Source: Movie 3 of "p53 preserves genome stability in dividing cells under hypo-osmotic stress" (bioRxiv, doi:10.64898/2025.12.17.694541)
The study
The authors keep cultured human RPE-1 cells (hTERT-immortalized, near-diploid) in diluted medium for up to three days and examine how long-lasting hypo-osmotic stress affects growth and division.

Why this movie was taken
It follows single cells and their descendants over time. RPE-1 cells stably express the FUCCI cell cycle marker: red nuclei are in G1, yellow/orange in S, green in G2. Fluorescence is overlaid on phase contrast. Cells were seeded, ideally one per site, on fibronectin-coated circular micropatterns (8000 µm² each) that keep each family in place; the surface between circles is blocked against attachment. The label "Hypo" means medium mixed 1:1 with deionized water (about 136 mmol/kg; undiluted medium is about 309). A separate movie shows the iso-osmotic control (medium mixed 1:1 with PBS). Single field with several circles, 20× objective, one image every 10 min for 72 h; clock printed in h:min:s. Scale bar 100 µm.

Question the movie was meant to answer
How do individual cells and any descendants behave with respect to the cell cycle during 72 h in hypo-osmotic medium?

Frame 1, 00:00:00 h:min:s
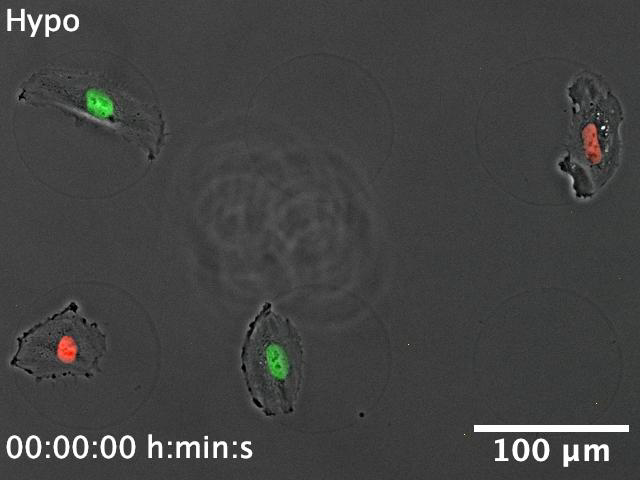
Four founder RPE-1 cells, each alone on its own fibronectin island, begin a three-day test of whether dilute medium lets them pass through the cell cycle and leave cycling daughters. FUCCI normally reads that progress through regulated protein destruction: a Cdt1-based reporter accumulates in G1 nuclei and is degraded as S phase begins, while a geminin-based reporter builds up through S and G2 and is destroyed in late mitosis and G1. Both overlap in S phase.

Two cells have G1 nuclei and two have G2 nuclei, so the founders meet the stress from different cycle positions. The G2 cells need only to enter mitosis, whereas the G1 cells must first pass into S. Dark spots inside the nuclei are probably nucleoli, where reporter is sparse.

All four are attached and spread, with dark, irregular margins that suggest ruffling or retracting edges. None fills its circle, and several lie along its border, so there is room for descendants.

Hypotonic medium drives water into cells within minutes; ion and osmolyte loss then usually restores much of the volume. This frame has no pre-dilution reference, so swelling cannot be judged. What follows will show whether cells divide, and whether their daughters re-enter S phase or stay in G1.

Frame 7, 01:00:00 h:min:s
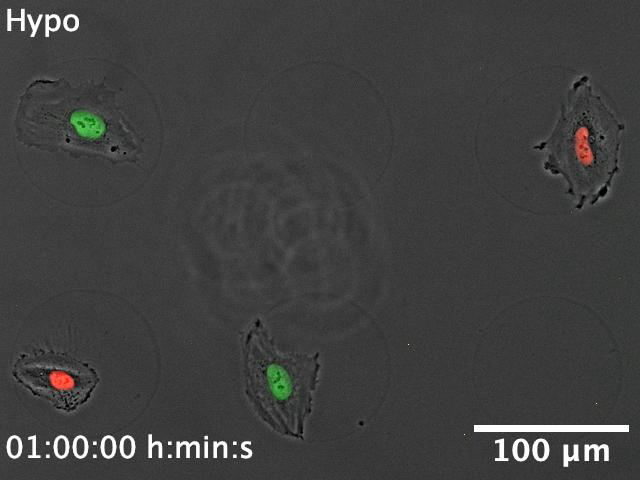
All four founders stay in the cycle phase they started in, while their actin-driven edges keep remodelling. Both G2 nuclei retain the geminin reporter and neither cell rounds for mitosis. Both G1 nuclei keep the Cdt1 reporter without a visible geminin signal, so neither shows S-phase entry. One hour is short against these phases, so this is no evidence of arrest.

The smaller G1 cell changes most. It holds its area for about 40 minutes, then pulls in its inner margin within roughly 10, leaving fine retraction fibres, probably membrane tethers still held to fibronectin by integrins. Dark spots gather near its opposite edge, perhaps ruffles or vesicles. The other G1 cell fills its notch and becomes spindle-shaped with spiky margins, and the G2 cell that began as an arc broadens.

Active adhesion and protrusion thus continue in dilute medium. Osmotic volume adjustment could contribute, but ordinary migration would look similar, and spread area does not report volume.

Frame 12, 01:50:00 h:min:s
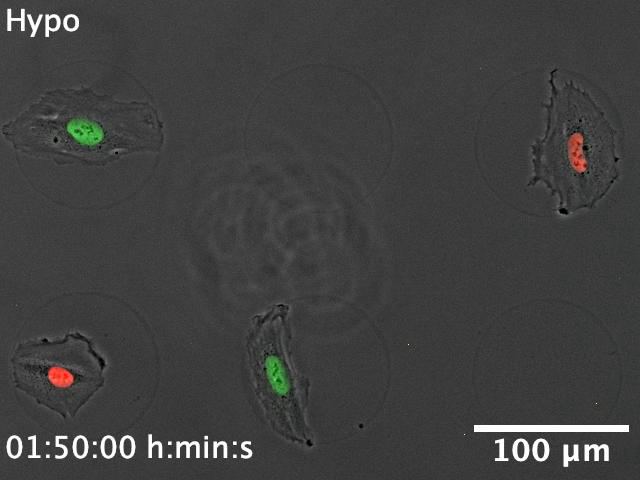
The smaller G1 cell reverses its retraction, so the earlier collapse was neither lasting detachment nor the start of death. From about 01:20 it spreads back over the fibronectin it had vacated, behind a dark, ruffled front that is broad and continuous by 01:50. Renewed actin polymerization, with new integrin adhesions, probably drives this; old retraction fibres may have guided it. The dark spots at its opposite edge have largely cleared, which favours transient ruffles there.

The G2 cell that had broadened pulls in its free inner corner over about 30 minutes and becomes a narrow crescent along its island's border. The other G2 cell stretches into a spindle spanning its island, while the larger G1 cell keeps a spiky inner margin. Such switching suggests ordinary protrusion–contraction cycles, though an osmotic contribution remains possible.

No founder changes phase: both G2 nuclei stay intact and geminin-positive without mitotic rounding, and both G1 nuclei remain Cdt1-positive. Under two hours, this still does not indicate arrest.

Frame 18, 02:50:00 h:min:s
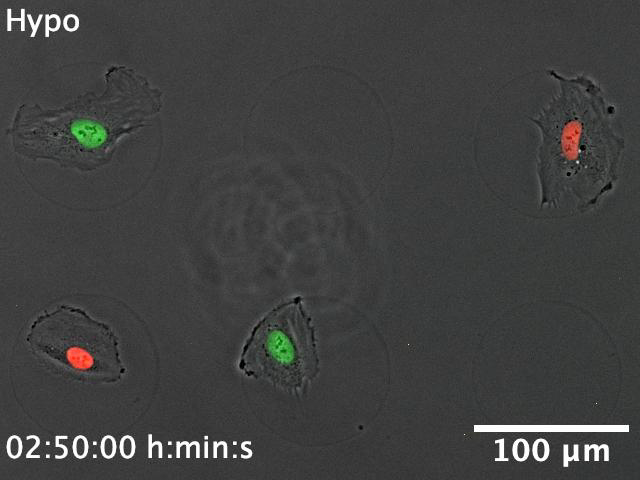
The founders still hold their cycle phases nearly three hours in, while the smaller G1 cell turns from spreading in place to polarized migration. Its lower tip withdraws within about 10 minutes; its rear then leaves the island border as a broad ruffling front advances inward. The nucleus, now toward the rear, moves roughly 17 µm in the hour. Actin assembly in front and myosin-driven contraction behind probably drive this.

The crescent-shaped G2 cell reorients faster. Its long tail shortens mainly after 02:20, leaving retraction fibres, while a dark ruffle appears on its border side at 02:40 and widens into a continuous front by 02:50. It stays flat with an intact geminin-positive nucleus, so this is tail retraction, not mitotic rounding. The other G2 cell extends a broad lobe from one end.

The larger G1 cell collects dark and bright granules beside its nucleus, possibly vesicles or macropinosomes, but shows no S-phase entry.

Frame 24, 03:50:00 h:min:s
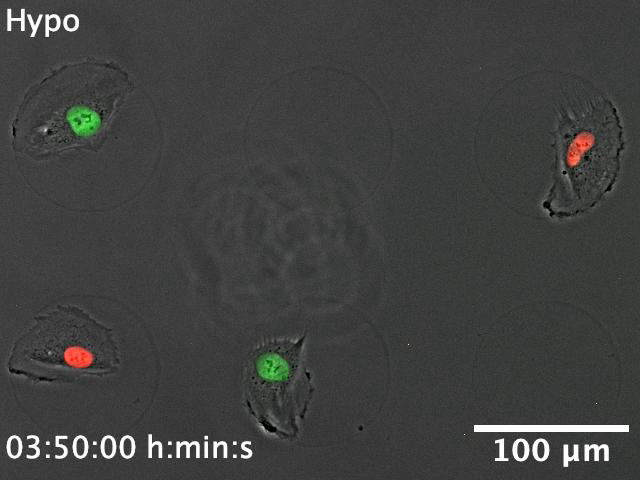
All four founders remain in their starting cycle phases, while three of them reverse or redirect their polarity. The smaller G1 cell's inward migration did not last: its inner front loses its ruffles, its nucleus barely moves, and from about 03:20 it extends a new ruffling edge from its former rear back toward the island border. The G2 cell that had shortened its tail now builds its front at that end, and its opposite end lets go between 03:40 and 03:50, leaving retraction fibres. Its nucleus shifts roughly 14 µm toward the new front.

The larger G1 cell withdraws its spiky inner margin, hugs the border as a crescent, then abruptly retracts one end. Its nucleus bends into a lobed shape as this happens, probably squeezed by cytoskeletal contraction; it remains a single Cdt1-positive nucleus, so this is not division. The other G2 cell merges its lobes into one broad lamella along the border.

The non-adhesive boundary probably stops fronts and favours repolarization. Both G2 nuclei stay intact and geminin-positive, without mitotic rounding.

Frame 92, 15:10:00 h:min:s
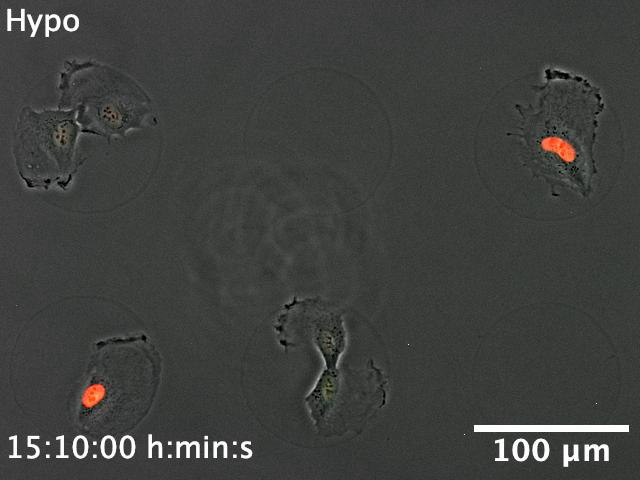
Both G2 founders complete mitosis and cytokinesis in dilute medium. One loses its distinct nucleus by 06:50, rounds and splits at about 07:40; the other does so at 08:50 and splits at about 09:30, so mitosis itself takes under an hour. The sisters respread within 20 minutes, and their strong geminin signal disappears, consistent with APC/C-driven destruction at mitotic exit. Weak reporter in all four daughters fits early G1, before Cdt1 reporter builds up. One pair now shows a faint mixed tint, perhaps early accumulation, but is too dim to call S phase.

The sisters stay joined at a narrow contact, fronts pointing oppositely, and each pair circles counterclockwise, about half a turn in three hours. Confinement and contact-guided polarity probably sustain this; the contact may be an adhesion or a lingering midbody bridge.

The original G1 founders remain single and strongly Cdt1-positive after 15 hours, probably delayed in G1, though arrest is unproven. Their slight tint shift stays well below the geminin level of the G2 founders, and in the larger one it rises alongside Cdt1, so it does not establish S entry. That cell's nucleus repeatedly bends during migration, suggesting more than one brief squeeze. The smaller one also circles counterclockwise, about one lap in four to five hours, so rotation does not need a sister.

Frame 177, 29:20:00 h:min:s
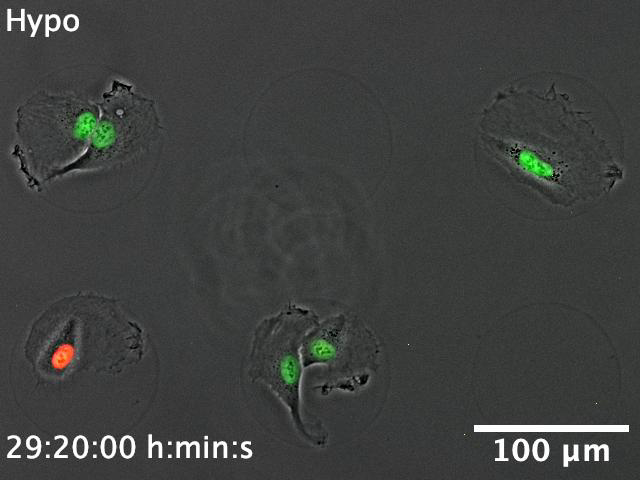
Dilute medium is not blocking G1 exit or S phase: all four daughters and the larger G1 founder have now passed into G2. Geminin reporter climbs in the founder from about 19–22 h and in the daughters from about 21:30–25:00, 14 to 15.5 hours after birth. Cdt1 reporter then fades, from 25:20 in the fastest daughter to only a trace in the slowest at 29:20, consistent with ubiquitin-mediated destruction, probably via SCF-Skp2. None has divided since.

That founder was therefore delayed in G1 for about 20 hours, not arrested. Its nucleus stays bilobed, so a lasting indentation is likelier than a squeeze. One sister pair loses Cdt1 reporter about an hour apart, the other about 3.5 hours apart, so shared birth does not enforce synchrony.

The smaller founder starts toward S phase but turns back. Its geminin signal rises from about 19:00, peaks near 22:50 at a level typical of its G2 neighbours, and is back at its 18:00 level by 27:00, while Cdt1 reporter stays high. APC/C-Cdh1 probably lost and then regained activity without S phase taking hold. Models place return to quiescence only before that inactivation [PMC5983510], so this reversal is unusual.

It keeps circling counterclockwise until about 28 h, then reverses. One sister pair had reversed at about 22:30.

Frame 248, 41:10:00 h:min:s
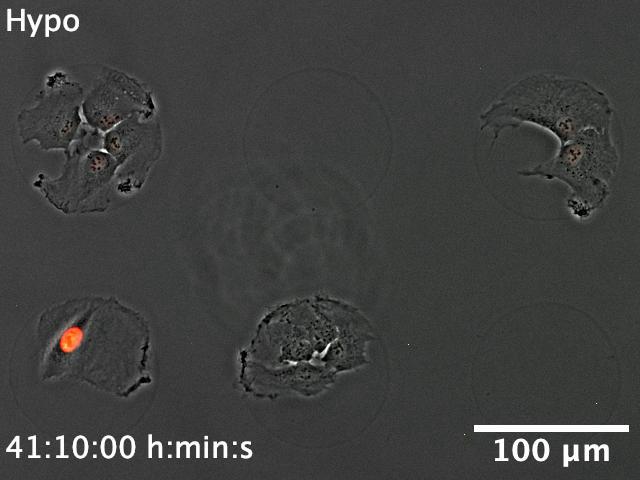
Hypo-osmotic medium permits a full cycle from mitosis to mitosis: all five G2 cells round up and divide, so the two sister pairs are now families of four and the larger, long-delayed G1 founder has two daughters. The founder rounds from about 34:20 and splits at 35:00; its bilobed nucleus did not prevent division. One pair of sisters splits at 36:20 and 36:40, the other at 36:20 and 37:00. The first pair had lost Cdt1 reporter 3.5 hours apart, so its slower sister caught up before mitosis. The founder's daughters are joined only by a thin strand at 37:50, probably a late cytokinetic bridge or adhesion tether, but regain broad contact by 38:20.

Geminin reporter is nearly gone from the daughters, as expected after APC/C reactivation; faint signal in one quartet fades by about 39:20. Weak Cdt1 reporter then appears, first in the founder's pair around 40:00 and in that quartet by 41:10, indicating early G1. The other quartet is still too dim although it divided at almost the same time, so its reporter is probably made more slowly or destroyed for longer.

The smaller founder remains undivided and Cdt1-positive at 41 hours, with no second geminin pulse, yet its ruffling front circles the island clockwise in roughly three hours. Its cycle block therefore spares motility. One quartet forms a similar pinwheel, with each front facing clockwise.

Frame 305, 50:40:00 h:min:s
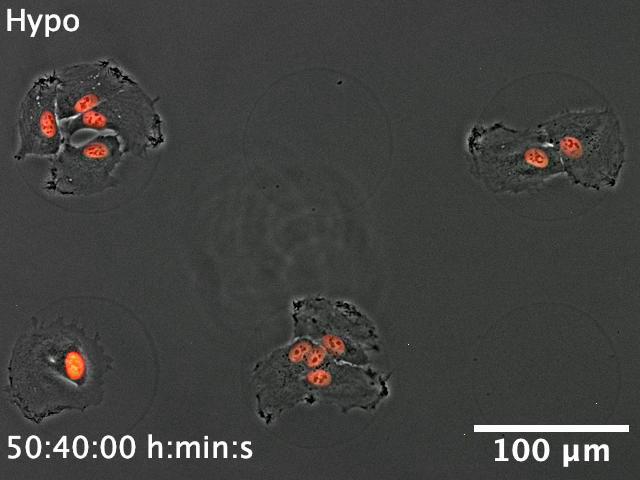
All ten descendants have settled into G1 in dilute medium: every nucleus now carries strong Cdt1 reporter, none shows clear geminin, and there are no new divisions. The quartet that was still unlabelled has caught up, but its nuclei remained about a third duller than the other quartet's at 46:50. Both quartets were born between 36:20 and 37:00, so age hardly explains this; family differences in reporter synthesis or in the ligases that destroy it are likelier.

The founder's daughters are nearly 16 hours old and the quartets about 14, without visible S-phase entry. The quartets' mothers added geminin 14 to 15.5 hours after birth, so this fits a long G1 and does not yet show arrest.

The remaining founder is still undivided and brightly Cdt1-positive. Its nucleus looks more orange because its geminin-channel signal creeps up, but it stays far below the earlier pulse, too little to establish a new start. It keeps respreading and retracting.

Motility persists everywhere. The founder's pair turns clockwise about once in four hours, joined throughout. The two quartets rotate oppositely, the duller one counterclockwise until it stalls near 49 h. One of its cells hangs on by a narrow contact around 48:00 and regains broad contact by 49:10, so sibling contacts are labile.

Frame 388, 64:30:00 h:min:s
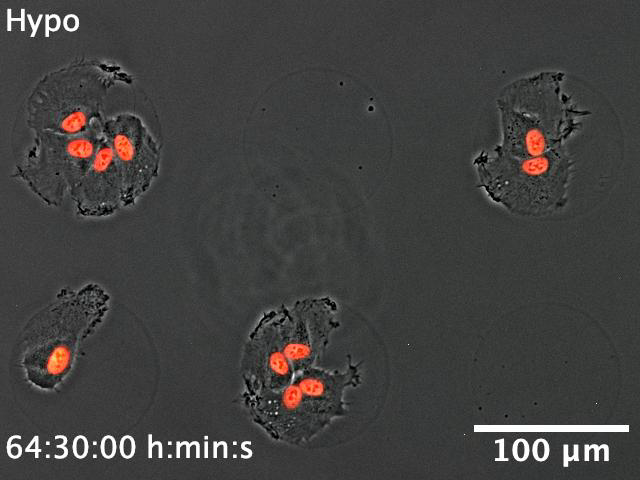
All ten descendants remain in G1 in dilute medium: none divides or shows clear geminin reporter, and most nuclei are brighter with Cdt1 reporter than at 50:40, probably because it keeps accumulating undegraded. The founder's daughters are now 29.5 hours old and both quartets about 28, roughly twice the 14 to 15.5 hours their mothers' generation of quartet cells needed to add geminin. G1 is therefore really prolonged. Crowding is an unlikely sole cause, because in the iso-osmotic control quartet cells on the same kind of island begin S phase within about 5 to 13 hours. A p53–p21-type block is one guess: in other RPE-1 cultures, p21 inherited from the mother holds daughters in G1 [PMC5364389]. Slow growth could contribute, and delay cannot yet be told from arrest.

The remaining founder is still single after 64 hours. Its orange tint eases slightly and does not progress, so low geminin, autofluorescence or signal overlap are all possible.

Motility is spared: the pair still turns clockwise about once in four hours. One quartet also circles clockwise throughout, about once in six hours, while the other hardly turns until about 56 h and then follows the same direction. Each has one cell partly separating and then rejoining.

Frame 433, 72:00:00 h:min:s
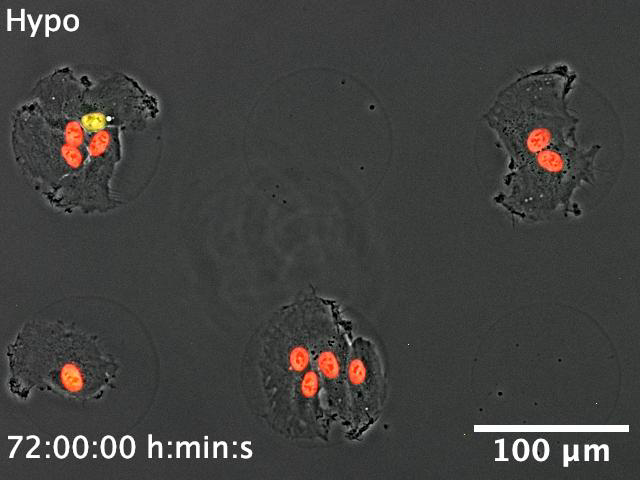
Dilute medium does not permanently hold every descendant in G1: one cell of a quartet is now entering S phase. Its nucleus adds geminin reporter to its Cdt1 reporter from about 66:40, clearly by 68:10, and Cdt1 reporter begins to fall by 72:00, as expected once APC/C-Cdh1 is inactivated. That cell is about 30 hours old at onset, against 14 to 15.5 hours for its mother's generation, so its block was a delay. Its three siblings, the other quartet and the founder's pair remain Cdt1-positive at 35 to 37 hours of age, so shared medium and island still allow individual timing. Cell-to-cell differences in CDK2 activity or p21 might underlie this.

The remaining founder ends undivided after 72 hours. Its stable tint lacks the daughter's progression, which argues against S entry, but a reversible delay remains possible.

In the other quartet, one nucleus is accompanied from about 66 h by a tiny Cdt1-positive body that moves with it. It may be a micronucleus, which would imply a chromosome error at mitosis, or a nuclear bleb; it was not clear earlier.

All stay motile. One cell of that quartet shrinks back at 69:40 but respreads by 70:00 with its nucleus intact, so this was retraction, not mitosis. The pair still turns clockwise, but half a turn now takes nearly three hours, slower than before.

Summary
RPE-1 cells report their cycle phase through regulated destruction of two FUCCI reporters. The Cdt1 reporter marks G1, the geminin reporter marks G2, and both overlap in S.

In dilute medium, four spread, motile founders became eleven cells over 72 h. The two G2 founders divided at about 07:40 and 09:30. Their four daughters added geminin 14 to 15.5 h after birth. The larger G1 founder did so only after about 20 h in medium, and all five were in G2 by about 29:20. They divided between 35:00 and 37:00, giving two quartets and a pair.

The ten descendants then accumulated Cdt1 reporter and stayed in G1, in most cases to the end. One quartet cell added geminin from about 66:40 and was progressing through S phase at 72:00. The smaller G1 founder never divided, but showed a transient geminin rise between about 19 and 27 h.

Actin-rich ruffling, retraction and circling continued throughout, so motility and the cycle are separable here. I saw no founder or descendant die.

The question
Cells in hypo-osmotic medium can complete S phase and mitosis, but cycling becomes slow and uneven. Three founders divided, and their families reached four, four and two cells. In the last generation, nine of ten cells were still in G1 at 72:00, 35 to 36 h after birth in the quartets and 37 h in the pair. One daughter's S entry, at about 30 h of age, shows that this delay can be overcome.

The movie answers the descriptive question clearly for these four families. In the iso-osmotic control movie, all five founders divide, first- and second-generation daughters add geminin about 5 to 13 h after birth, and every island ends with eight or more cells. Because that medium is equally diluted, low osmolality rather than lost nutrients probably causes the delay. One field per condition cannot settle how general it is, and arrest and long delay remain unresolved.

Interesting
1. The undivided founder made an abortive start. Its nuclear geminin signal rose from about 19 h to a G2-like level near 22:50, then fell back by 27 h, while Cdt1 reporter stayed high. This could mean transient APC/C-Cdh1 inactivation without S phase, although models place return to quiescence only before that inactivation [PMC5983510]. Confidence is high in the pulse and low in its cause; bright Cdt1 signal partly saturates the display, so a small dip could be hidden. A CDK2 sensor, EdU and DNA content would test it.

2. G1 lengthens from one generation to the next, and unequally among siblings. Daughters may inherit stress memory, such as p53–p21 activity, as RPE-1 daughters inherit p21 in other work [PMC5364389]. Crowding is less likely, since fuller control islands keep cycling. Confidence is high in the lengthening here and low in its cause. Tracking p21 and CDK2 across families, with p53 loss or return to iso-osmotic medium, would separate these.

3. The undivided founder circles counterclockwise to about 28 h, then clockwise about every three hours until roughly 41 h; sister groups also rotate, and one pair and one quartet change direction. Confinement probably sustains polarity independently of division, while its handedness is not fixed. Confidence is high in the motion and moderate in the explanation. Unconfined cells, and Rac or cadherin inhibition, would test it.

